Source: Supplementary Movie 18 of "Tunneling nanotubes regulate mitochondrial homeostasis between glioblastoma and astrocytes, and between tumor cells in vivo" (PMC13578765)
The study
The authors study tunnelling nanotubes (TNTs), thin membrane bridges between cells, and ask whether mitochondria move through them between cancer cells and between cancer and healthy cells. Most of the work is in cultured glioblastoma cells and astrocytes; a tongue tumour model is used for imaging in live animals.

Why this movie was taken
It is part of the search for TNT-like connections in vivo. Human head and neck cancer cells (HN12) were injected into the tongue of immunodeficient nude mice as a 1:1 mix: donor cells with LifeAct-BFP2 (actin, blue) and mitoGFP (mitochondria, green), and acceptor cells with mCherry-F-tractin (actin, red). The tumour was filmed in the anaesthetised mouse by two-photon microscopy. The matching figure legend gives maximum projections of 44 planes, 0.7 µm apart, every 5 min. Left: wider view, scale bar 20 µm. Right: apparently an enlargement of it, scale bar 10 µm. The printed clock runs from 00:00 to 01:55, read as hours:minutes.

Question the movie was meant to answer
Can thin actin-containing connections between tumour cells be seen in a living animal, and if so, what are their thickness, length and lifetime?

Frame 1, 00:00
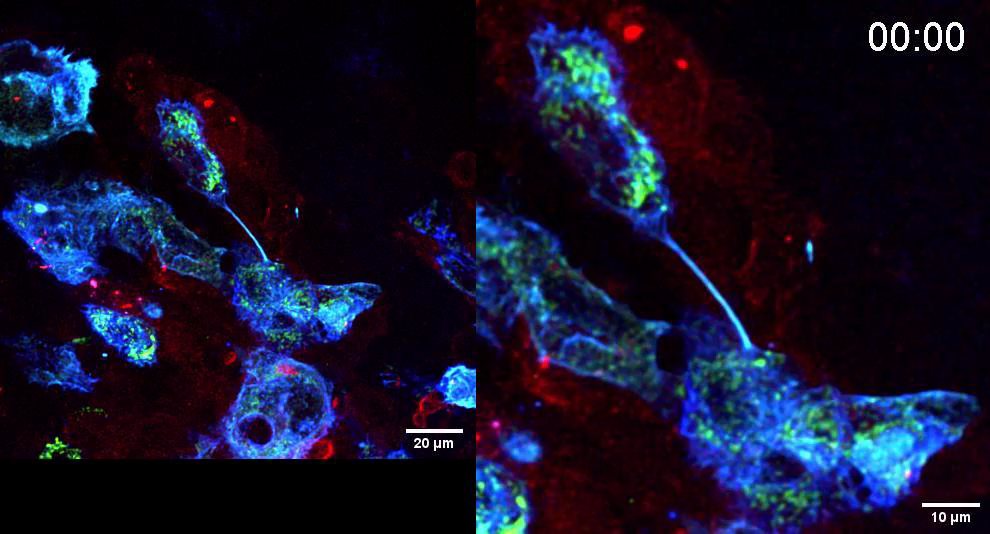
HN12 carcinoma cells are growing as a tumour in a living mouse tongue, where each cell's actin cortex sets its shape and drives protrusion against neighbours and matrix. In culture, tunnelling nanotubes are actin-supported membrane tubes that join the cytoplasm of two cells and can carry organelles, including mitochondria. The mixed labels separate donors, with LifeAct-BFP2 and mitoGFP, from acceptors, with mCherry-F-tractin, so the movie can ask whether such bridges form in tissue, how long they last and which cells they join.

At the start a bridge already exists. An elongated donor cell packed with mitochondria tapers into a thin LifeAct-rich process that spans roughly 24 µm to a donor cluster, bowing by only about 1 µm, so it is close to taut or held by the tissue around it. It looks about 1 µm wide, no wider than the finest spots in this view, so its true width may be smaller. Both ends carry donor markers, so this is a donor-donor link. No discrete mitochondrion is evident inside, and the even signal there in the mitoGFP channel is probably bleed-through.

Acceptor-label signal lies nearby: a broad dim area flanks the elongated cell and bridge, probably acceptor cells, and small outlined bodies adjoin other donors. None is seen joined by a thin process.

The projection cannot show whether the tube is open or even fused at the far end. A long protrusion, a retraction fibre or a remnant of division remains possible.

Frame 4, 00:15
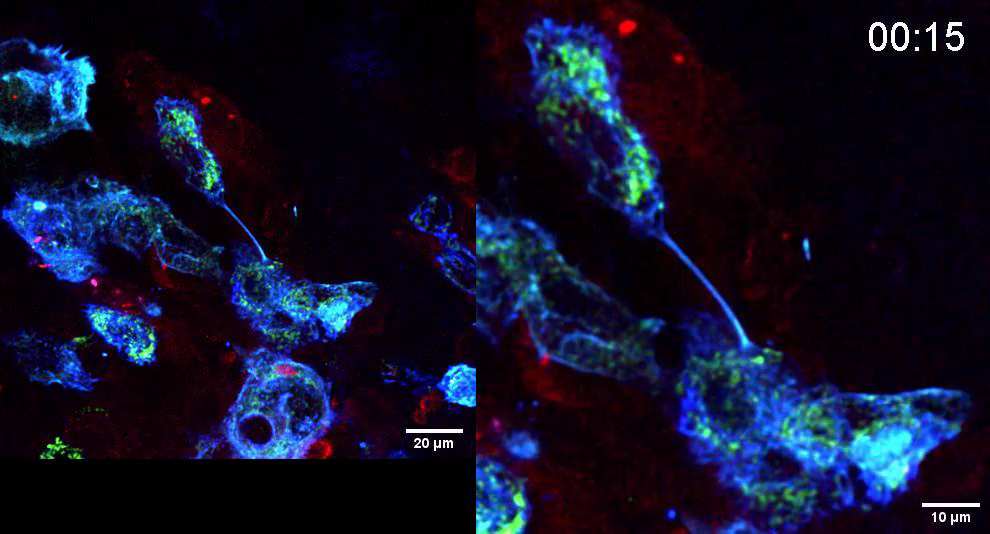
The donor-donor bridge holds for the full 15 minutes, still spanning about 24 µm with the same gentle bow. LifeAct dims in the half nearer the elongated cell at 00:10 and largely recovers by 00:15 without a gap. A filopodium often extends and retracts within minutes, so this stability suggests a supported, anchored process, although a long-lived retraction fibre or a division remnant could persist as well. The process broadens into a small actin-rich foot where it meets the cluster, consistent with firm attachment but not proof of fusion.

The elongated donor cell keeps its mitochondria packed in its body, and no distinct mitoGFP body appears in the bridge; a quick passage between the five-minute samples could be missed. The gap between the cluster and an adjacent flat donor looks more open along its lower side as that cell's end fades, perhaps through slight retraction or a small shift in depth.

The flat donor loses about a quarter of its LifeAct signal, and the acceptor-label area beside the elongated cell loses about a third. Acceptor signal rises in another cell group at the far edge, so bleaching alone does not explain the change; tissue shifting in depth probably contributes. Acceptor cells are therefore becoming harder to see, which weakens any later failure to find a donor-acceptor link.

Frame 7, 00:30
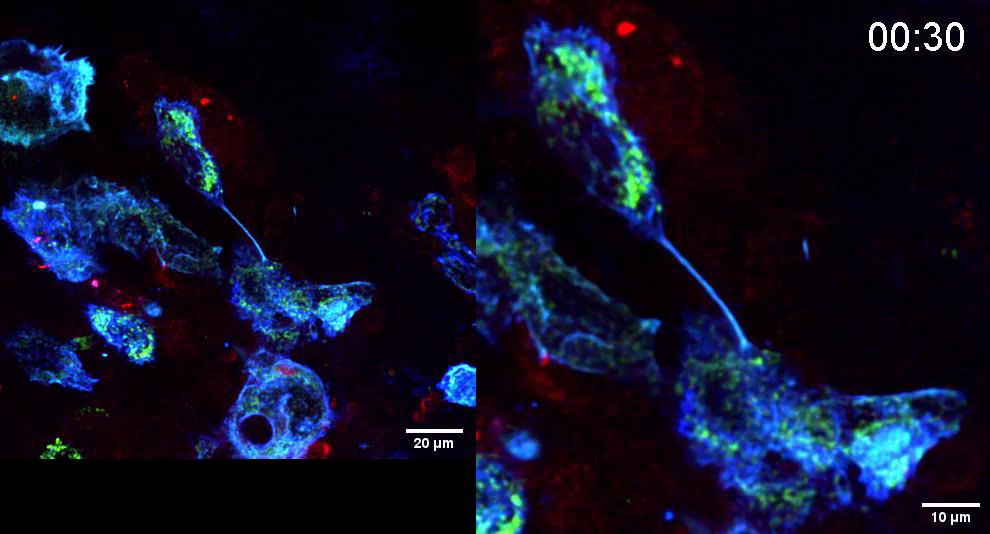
The donor-donor bridge is being maintained rather than remodelled. At 30 minutes it still spans about 24 µm, with the same gentle bow and the same two attachment sites. It looks slightly thinner and dimmer near the elongated cell at 00:20 but recovers by 00:25, so this is not a lasting break. Bundled actin, perhaps with steady subunit replacement, probably supports it, though LifeAct intensity alone cannot show turnover. The two bodies are not moving apart, so the process is not being drawn out now as a growing retraction fibre would be; it could still have formed that way earlier. No midbody-like swelling is evident, which slightly weakens the division-remnant idea without excluding it.

Mitochondria remain in the cell bodies, with no distinct mitoGFP body in the bridge at any sampled time.

The neighbouring donor's faded lower end reappears at 00:20–00:25 and fades again by 00:30, so the earlier suggestion of retraction is weakened: a shift in depth or reversible edge movement fits better.

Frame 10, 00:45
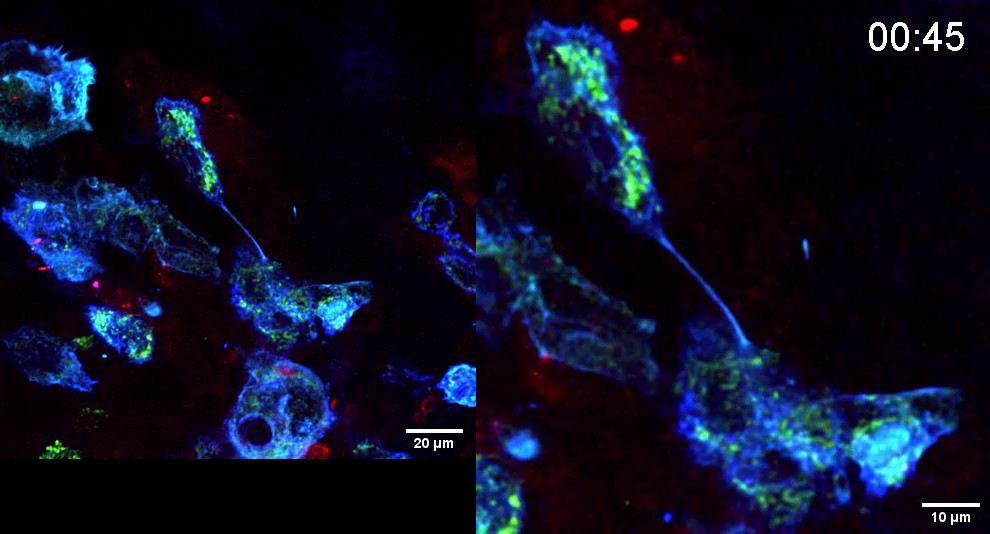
The donor-donor bridge remains anchored at both ends, giving it an observed lifetime of at least 45 minutes with little change in its roughly 24 µm span or gentle bow. LifeAct signal weakens along most of the bridge at 00:35, least at the foot, and partly returns by 00:40 without any break. By 00:45 the end at the elongated cell has recovered while the middle stays dimmer. A fall along most of the length is harder to explain by actin loss at one spot than by a small shift in depth. Both cell bodies nearly hold their positions, so the link is probably under little changing load. Mitochondria stay packed in the elongated cell, and none is distinct in the bridge.

Beside the bright donor cell at the edge of the wider view, broken LifeAct-positive patches that were present from the start are almost lost at 00:35 and return in the same place by 00:40. Reappearance of the same pattern points to a structure passing in and out of the imaged depth rather than to a new protrusion. The patches reach no clear partner and are not evidence of a second bridge.

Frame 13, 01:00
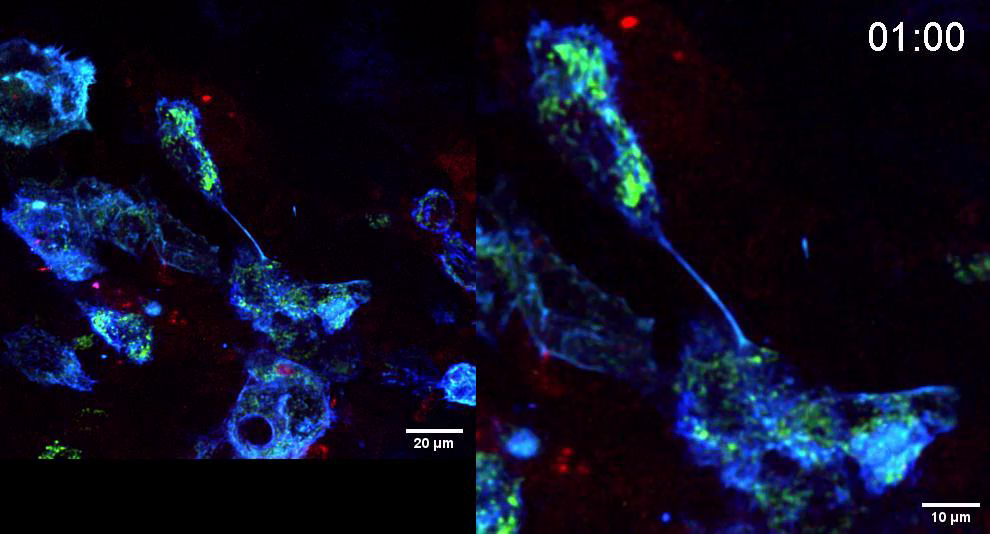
The donor-donor bridge reaches an observed lifetime of at least one hour, still joining the same two sites across roughly 24 µm with its gentle bow. The elongated cell and the cluster nearly keep their positions, so the link is neither being drawn out nor reeled in. Its LifeAct signal is strong at 00:50, dims again at 00:55, most near the elongated cell, and is continuous at 01:00, a reversible dip like those before. A stable actin core and firm end attachments probably hold it, but persistence alone does not show that the tube is open. Mitochondria stay within the cell bodies, and none is distinct in the bridge.

The LifeAct patches beside the bright edge donor fade at 00:50, return by 00:55 and are stronger at 01:00 than before, reaching about 20 µm from that cell in a broad, broken band. They may be parts of a flattened donor process. At 01:00, mitoGFP-positive material, acceptor-label spots and faint donor patches also appear together at separate sites. Such scattered, simultaneous arrivals fit tissue shifting in depth better than new protrusions or mitochondrial transfer.

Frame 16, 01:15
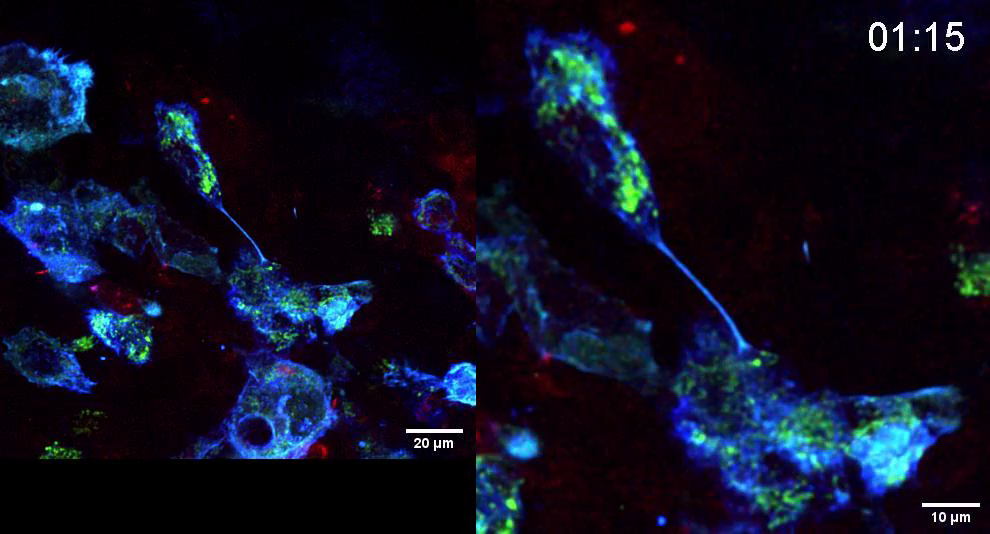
The donor-donor bridge now has an observed lifetime of at least 75 minutes, keeping its roughly 24 µm span, gentle bow and both attachment sites. Its LifeAct signal stays continuous through this interval without a clear dip near the elongated cell and is strong again at 01:15, which fits the view that the earlier dips were not progressive loss of the actin core. Mitochondria shift only slightly within the elongated cell. The foremost lie about 3 µm from its taper, as at the start, but none is distinct in the bridge, so the link persists without visible mitochondrial traffic at this sampling.

The bright edge donor's broken band becomes a continuous, broad process about 20 µm long, carrying mitoGFP signal near its far end by 01:15. It is several micrometres wide and reaches no visible partner, so it is not a nanotube candidate. It could be extending, but its outline was already there in fragments, so more of it has probably come into the imaged depth.

Elsewhere, the mitoGFP patch seen at 01:00 is gone at 01:05, then returns brighter at 01:10 and 01:15 close by, with acceptor-label spots near it. It has no clear LifeAct outline and no visible path to a partner, so it is probably part of a donor cell moving into the imaged depth. Its closeness to acceptor signal is not evidence of transfer.

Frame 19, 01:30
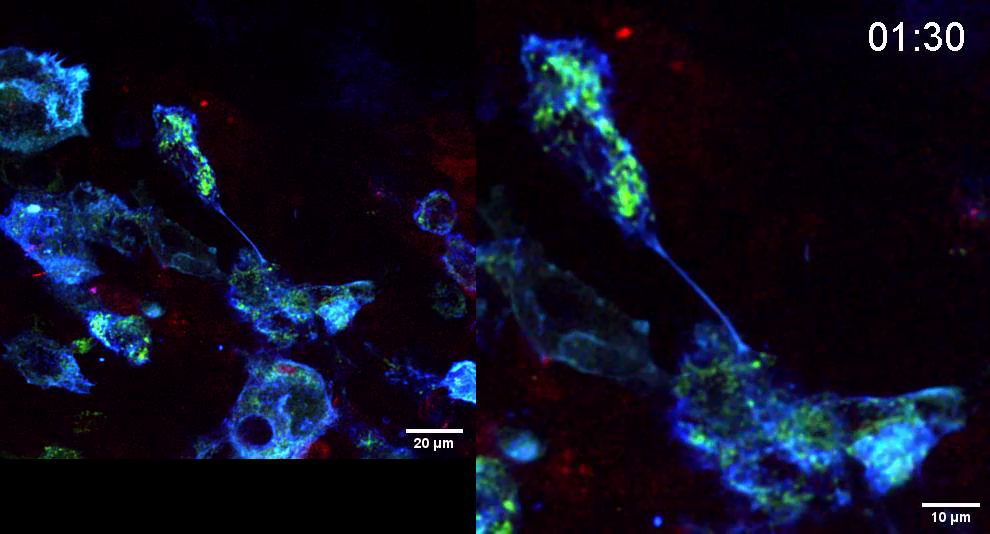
The donor-donor bridge reaches an observed lifetime of at least 90 minutes while the tissue around it deforms. Between 01:20 and 01:30 the elongated cell and the donors on its side shift sideways together by about 1-1.5 µm, while the cluster hardly moves. So many cells moving the same way points to bulk tissue movement rather than migration. The bridge swings with the elongated cell about its foot, and its roughly 24 µm span is kept because the shift runs largely across its axis. It tolerates this without detaching at either end, and its bow becomes slightly shallower.

Its LifeAct signal becomes fainter from 01:25 to 01:30, mainly in the half nearer the elongated cell, without a gap or a measurable loss of width. The flat donor neighbour, which has been fading since the start, dims further. Loss of some bundled actin is possible, but a gradual change in depth or tilt could explain both. Mitochondria rearrange slightly within the elongated cell, and none is distinct in the bridge.

The isolated mitoGFP patch nearly vanishes by 01:20 and is absent afterwards, supporting the view that it belonged to material shifting through the imaged depth. A faint LifeAct streak appears near its former site only at 01:20. It joins no identifiable pair of cells, so it does not qualify as a second bridge.

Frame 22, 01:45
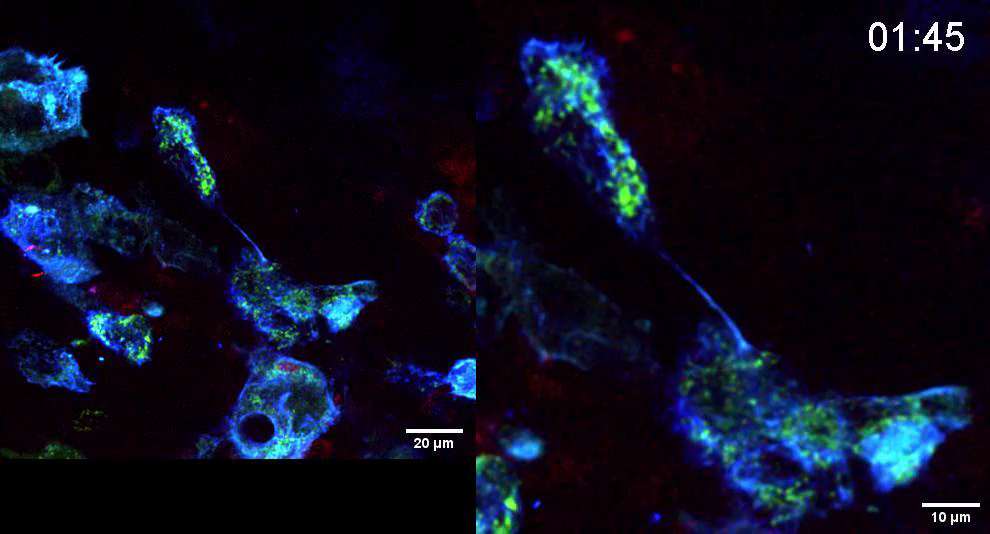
The donor-donor bridge remains in place at 105 minutes, with its roughly 24 µm span and firm foot on the cluster, but LifeAct signal near the elongated cell has weakened since 01:35. By 01:45 the stretch just beyond that cell's taper is barely detectable, fainter than in any earlier dip, while the half nearer the cluster keeps its signal. Actin could be thinning or disassembling there, perhaps before breakage. However, the flat donor neighbour continues its long fade over the same minutes, and dim donor profiles elsewhere weaken or vanish by 01:45, so a depth shift or tilt is at least as likely. The cell bodies do not separate and the bridge does not recoil, which argues against a break under tension.

The mitochondrial band joining the two denser groups in the elongated cell thins at 01:35 and is restored by 01:40, so there is no lasting redistribution, and none is distinct in the bridge.

The bright edge donor's broad process is strongest at 01:40 and fades by 01:45, again as if moving through the imaged depth. A compact mitoGFP-bright body near it in the single frame at 01:40 also gives signal in the acceptor channel, as did a smaller body nearby at 01:05. It has no traceable path and could be autofluorescent, so it is not evidence of transfer.

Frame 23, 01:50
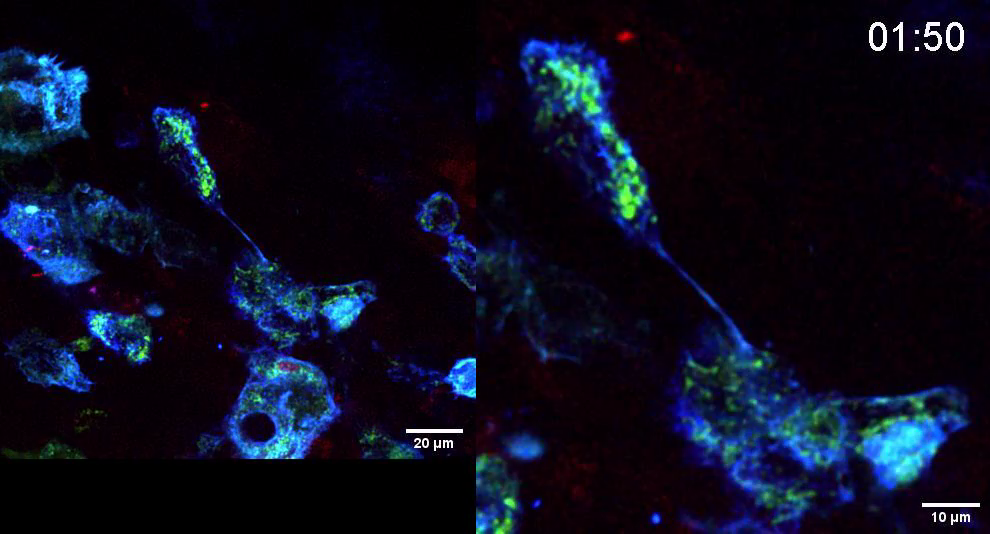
The donor-donor bridge has not broken. At 110 minutes LifeAct signal again runs unbroken from the elongated cell's taper to the foot on the cluster, including the stretch that was barely detectable at 01:45. Recovery within one five-minute step, with both attachments in place, argues against the progressive actin loss before breakage that I raised last time. The actin there either came back into the imaged depth or was quickly replenished. The foot end dims as the taper end recovers, and the flat donor neighbour fades further. A uniform shift in depth does not explain these opposite changes; a slight tilt of the tissue, or local actin turnover, could.

The bridge keeps its span of about 24 µm and its shallow bow, roughly 0.6 µm and therefore slightly straighter than in the first hour. It may be a little tauter after the tissue's sideways shift, though a change of viewing tilt would look the same. The foremost mitochondria still sit about 3 µm from the taper. A short arc of mitoGFP signal near the foot in the cluster, already faintly present, is brighter, but none is distinct in the bridge, so this is not evidence of transfer.

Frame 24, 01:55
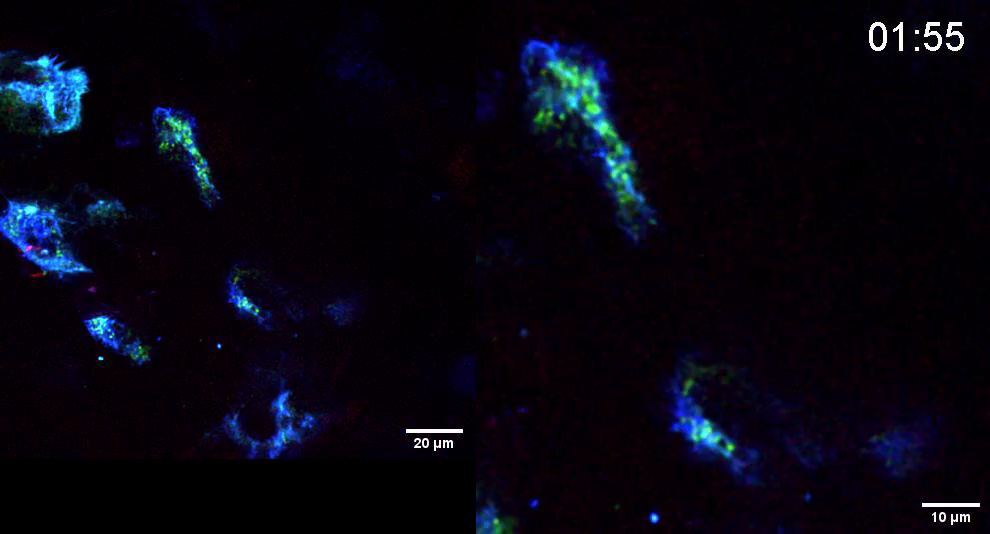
The bridge's fate is unknown at 01:55, because much of the tissue around it leaves the imaged volume at the same time. LifeAct signal is lost along the whole link and its foot, but the cluster also shrinks to a crescent, its bright neighbour becomes a faint patch, the large cell below leaves only fragments and the donors at the far edge vanish. So many cells could hardly dismantle their actin together within five minutes while others stay bright, so a depth shift or incomplete stack is far likelier than breakage. No recoiling stub is visible.

The observed lifetime is therefore at least 110 minutes, with neither formation nor loss captured. The elongated cell keeps about 80% of its LifeAct signal and its nearest donor neighbours on that side keep about three-quarters or more, against about 40% in the cluster and under a quarter in the bright neighbour and edge donors. The elongated cell and cluster therefore probably lie at different depths, and the 24 µm I gave as the span is a projected minimum. Mitochondria nearest the taper are largely lost from view while those in the rear half remain, so the loss grows toward the bridge; this is not dispersal within the cell. No donor-acceptor bridge or mitochondrial passage was seen, and whether the tube is open remains untested.

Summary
HN12 cells in this living tongue tumour keep an actin-supported link between separated bodies. At 00:00, LifeAct already runs from the taper of an elongated, mitochondria-rich donor to a small foot on a donor cluster. The link spans about 24 µm in projection and persists until 01:50. Its span stays nearly constant, and its bow eases from about 1 to 0.6 µm. From about 01:10 the elongated cell and donors on its side shift together by up to a few micrometres, and the link swings about its foot without detaching. It is thus firmly anchored, probably by bundled actin, through a bulk tissue movement. LifeAct dims at about 00:10, 00:20, 00:35, 00:55 and from 01:25 to 01:45, deepest near the elongated cell at 01:45, but is continuous again by 01:50. Depth shifts, tilt or local actin turnover could cause this. The flat donor beside the link and much acceptor signal fade throughout, each losing about two-thirds. Mitochondria rearrange slightly within the elongated cell, yet no distinct mitoGFP body appears in the link. At 01:55 LifeAct disappears from the link while the cluster and other donors also largely vanish. The cells have probably left the imaged volume, so the link's fate is unknown.

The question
Partly. A thin, actin-containing connection between tumour cells can be seen in a living animal, most clearly at 00:00, 00:30 and 01:15. It looks about 1 µm wide, no wider than the finest spots in the view, so this is an upper estimate. Its length is at least about 24 µm, because the projection hides any slope in depth. Its lifetime is at least 110 minutes, since neither its formation nor its loss is captured. TNTs elsewhere are described as 50-900 nm wide and 10-100 µm long, lasting minutes to hours (PMC13237313), so the link is compatible with one but not proved to be one. It is one donor-donor link. The movie does not show that it is open-ended or carries mitochondria. No donor-acceptor link was seen, but acceptor signal was weak and fading, so that absence counts for little.

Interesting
Mitochondria crowd the elongated cell to about 3 µm from the taper from the start but are not seen to enter. The neck may lack microtubule tracks or be too narrow. Passage between samples is possible, but in the study's cultured-cell Supplementary Movie 6 a mitochondrion moved only about 12 µm in 16 minutes; at that pace a crossing here would span several samples. The absence is moderately certain; the cause is a guess. Faster imaging with a microtubule label, and photoactivated mitochondria in one cell, would test it.

The large donor below the cluster keeps a round, actin-edged void about 11 µm across from 00:00 to 01:50, with an acceptor-channel patch elsewhere in its outline. It could be a vacuole, a cell-in-cell structure or a gap between cells. The void is clear, its identity is not. Single-plane views with membrane, nuclear and lysosomal markers would distinguish these.

The link survives sideways tissue movement while LifeAct dims and recovers, sometimes brightening at one end as it dims at the other. Tilt is at least as likely as local actin turnover. A membrane or volume-filling label would control for depth, and photobleaching fluorescently tagged actin would measure turnover.

